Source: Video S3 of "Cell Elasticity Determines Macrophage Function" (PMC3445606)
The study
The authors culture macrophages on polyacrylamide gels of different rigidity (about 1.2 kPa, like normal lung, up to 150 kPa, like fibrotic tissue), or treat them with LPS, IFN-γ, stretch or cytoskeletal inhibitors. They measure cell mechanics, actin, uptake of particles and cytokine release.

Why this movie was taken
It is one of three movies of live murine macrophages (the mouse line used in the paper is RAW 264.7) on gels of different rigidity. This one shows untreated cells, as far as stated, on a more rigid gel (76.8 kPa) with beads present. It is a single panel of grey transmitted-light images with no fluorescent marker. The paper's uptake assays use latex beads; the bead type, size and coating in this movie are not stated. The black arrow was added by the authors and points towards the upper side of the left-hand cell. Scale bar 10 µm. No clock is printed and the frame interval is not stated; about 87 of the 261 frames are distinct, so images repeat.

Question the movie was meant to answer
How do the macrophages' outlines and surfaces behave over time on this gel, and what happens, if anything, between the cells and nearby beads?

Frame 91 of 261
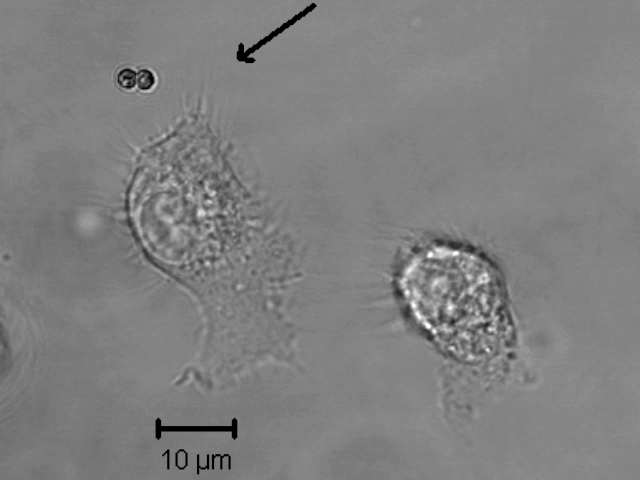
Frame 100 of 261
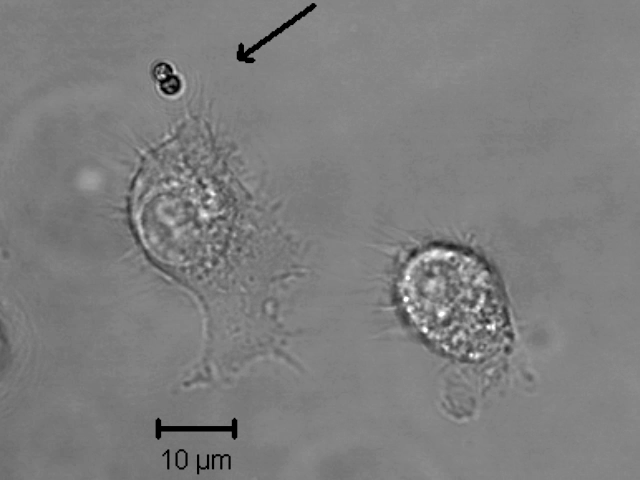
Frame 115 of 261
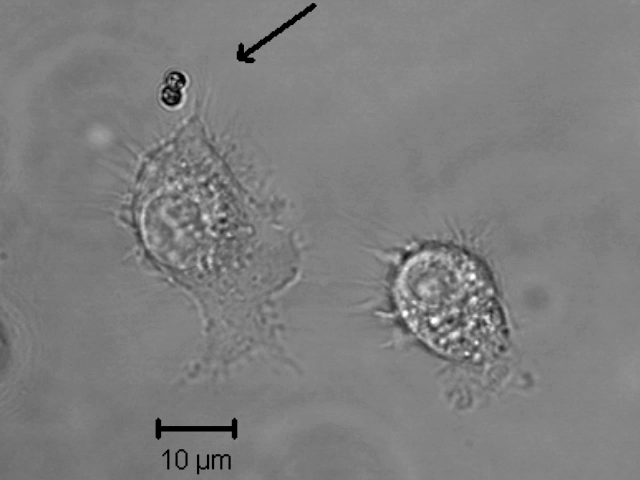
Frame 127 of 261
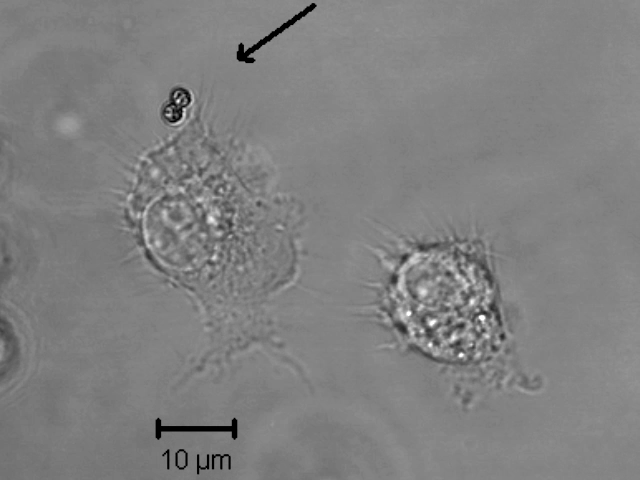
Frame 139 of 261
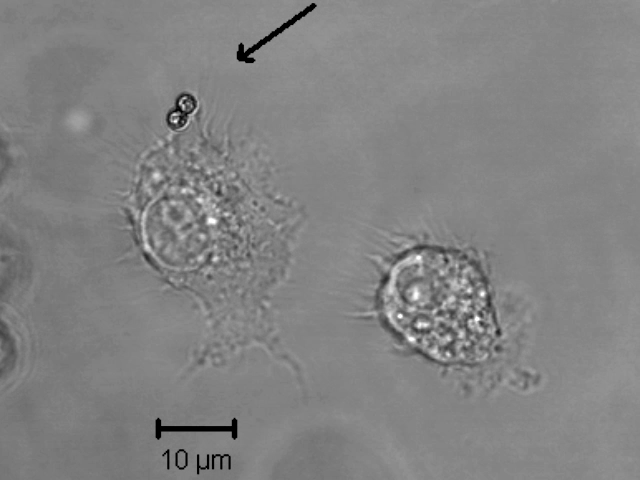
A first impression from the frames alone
The bead pair stops tumbling and runs inward while still outside the cell body. Seen: up to about frame 96 the pair flips between end-on and flat views and wanders. From about 106-111 it keeps nearly one orientation and moves steadily to the margin, while the blurred body nearby still wanders. The cell tip does not advance to meet it. Known: filopodia of macrophages can bind particles and retract. Inference: a thin process too fine to resolve tethers the near bead and pulls it in. Loss of rotation would then be a label-free sign of the moment of capture, earlier than any cup.

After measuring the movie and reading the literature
Bead pair stops tumbling before reaching the cell
In one event, a pair of beads tumbling near a macrophage almost stopped turning while still about 3 to 4 micrometres from the cell's visible tip and then moved nearly straight in, as if something too thin to see had caught it.

What cannot be tested comes first. This is one bead pair at one cell (1 of 1 event), without label, clock, inert beads or a free pair far from a cell. Neither of the two other movies shows a bead pair nearing a cell in the frames viewed. A process joining the bead was looked for and not seen, because the beads' diffraction rings cover the gap.

What is seen is firm. The movie has 87 distinct images. Up to frame 91 the pair steps 1.12 µm per image with almost no net direction and turns 33° rms. From 106 to 145 it turns 5° rms and covers 4.4 µm at straightness 0.93. None of 18 real 13-step windows before frame 91, and none of 20,000 block-bootstrap series, was as quiet or as straight. At frame 106 the bead edge was 3.1-3.9 µm from the cell tip, and the tip did not come forward by 112.

Two corrections to the first reader follow. Motion became aligned from frame 91, before rotation fell at 106. And rotation fell sharply but did not stop: bead texture matches between 106 and 112 (0.94) but only at 0.59 by 127, when focus had also changed, and the axis turned slowly by about 25°.

Between 94 and 106 the pair seems to swing about its near bead. No earlier window of 26 was as low, but the margin is slim (0.61 against 0.65) and it rests on five images.

Settling on the gel does not suffice: in the same focal state earlier the pair still turned 27° rms. Flow is unlikely, as an out-of-focus body moved the other way and the nucleus hardly moved, though that body lies at another height. Partial confinement at frames 34-85 means frame 106 is not proven first contact.

The likeliest reading is that an unseen part of the cell held the pair and drew it in (about 80%), probably a retracting filopodium (about 60%). A thin lamella would look the same. Attachment, retraction and actin are all inferred.

The authors already state that this movie shows two beads captured by a membrane projection; Figures 1-4 do not show the event. Protrusions that retract and pull beads in are known, most closely in PMC6032007. What is left is a measured loss of rotation before contact with the visible body, a modest addition and physically expected of a bound particle. Kress 2007 could not be opened.

The deciding test is timed, faster imaging with a membrane or F-actin label, using coated and inert pairs near to and far from cells.

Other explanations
Unseen thin lamella under or beside the pair carrying it rearward (about 20%, counted inside the 80%): predicts the same slow rotation and steady run; not separable without a label.
Settling or sticking to the gel (about 12%): tested by matching focal appearance. In the dark-centred state before 91 the pair still turned 27° rms (18 steps) against 5.9° at 106-127 (7 steps). Against it too is the straight 4.4 µm run. No free doublet far from a cell exists as control. Settling close to the gel may have helped bring it into reach.
Flow or drift (about 5%): the out-of-focus body moved about 8 µm the other way in y over 106-145, straightness 0.41, and the nucleus hardly moved. That body is at another height, so local flow near the gel is not strictly excluded.
Tracking artefact (about 3%): visible by eye in checks.
Earlier weak tether: over 34-85 the angular MSD levels near 1,500-1,700 deg² and the positional MSD rises slowly. Frame 106 is the time of sharp slowing, not proven first contact.

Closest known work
PMC6032007 (opened) is the nearest result I could read: labelled filopodia-like protrusions touch 4.5 µm beads, retract and pull them to the cell. Same: capture and pull-in. Differs: receptor-transfected RBL-2H3 cells; 'rotat' and 'Brownian' gave no passages. Left as new: a sharp, measured loss of bead-pair rotation before contact with the visible body, in one event.
PMC3445606 (source, opened): already names capture by a projection in this movie.
PMC3791455 (opened): macrophage filopodia hook surface-bound E. coli; no rotational change in passages found.
PMC11596049 (opened): macrophages engulf coupled beads placed by capillary; not capture at a distance.
PMC1913848 (Kress 2007, filopodia as phagocytic tentacles; could not be opened; title via): probably the closest of all; whether it treats rotation is unchecked.

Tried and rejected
Automatic gap locked to its own exclusion zone; replaced by a tip point read by eye. Gel speck failed as drift reference. No linking process could be seen. Pivot analysis over 106-127 was uninformative. My first null resampled single steps; real sliding windows and a block bootstrap were added. The claim in the first draft that all rotation freezes is withdrawn, because texture correlation decays after 112. Searches for rotational arrest as a capture sign found no match.

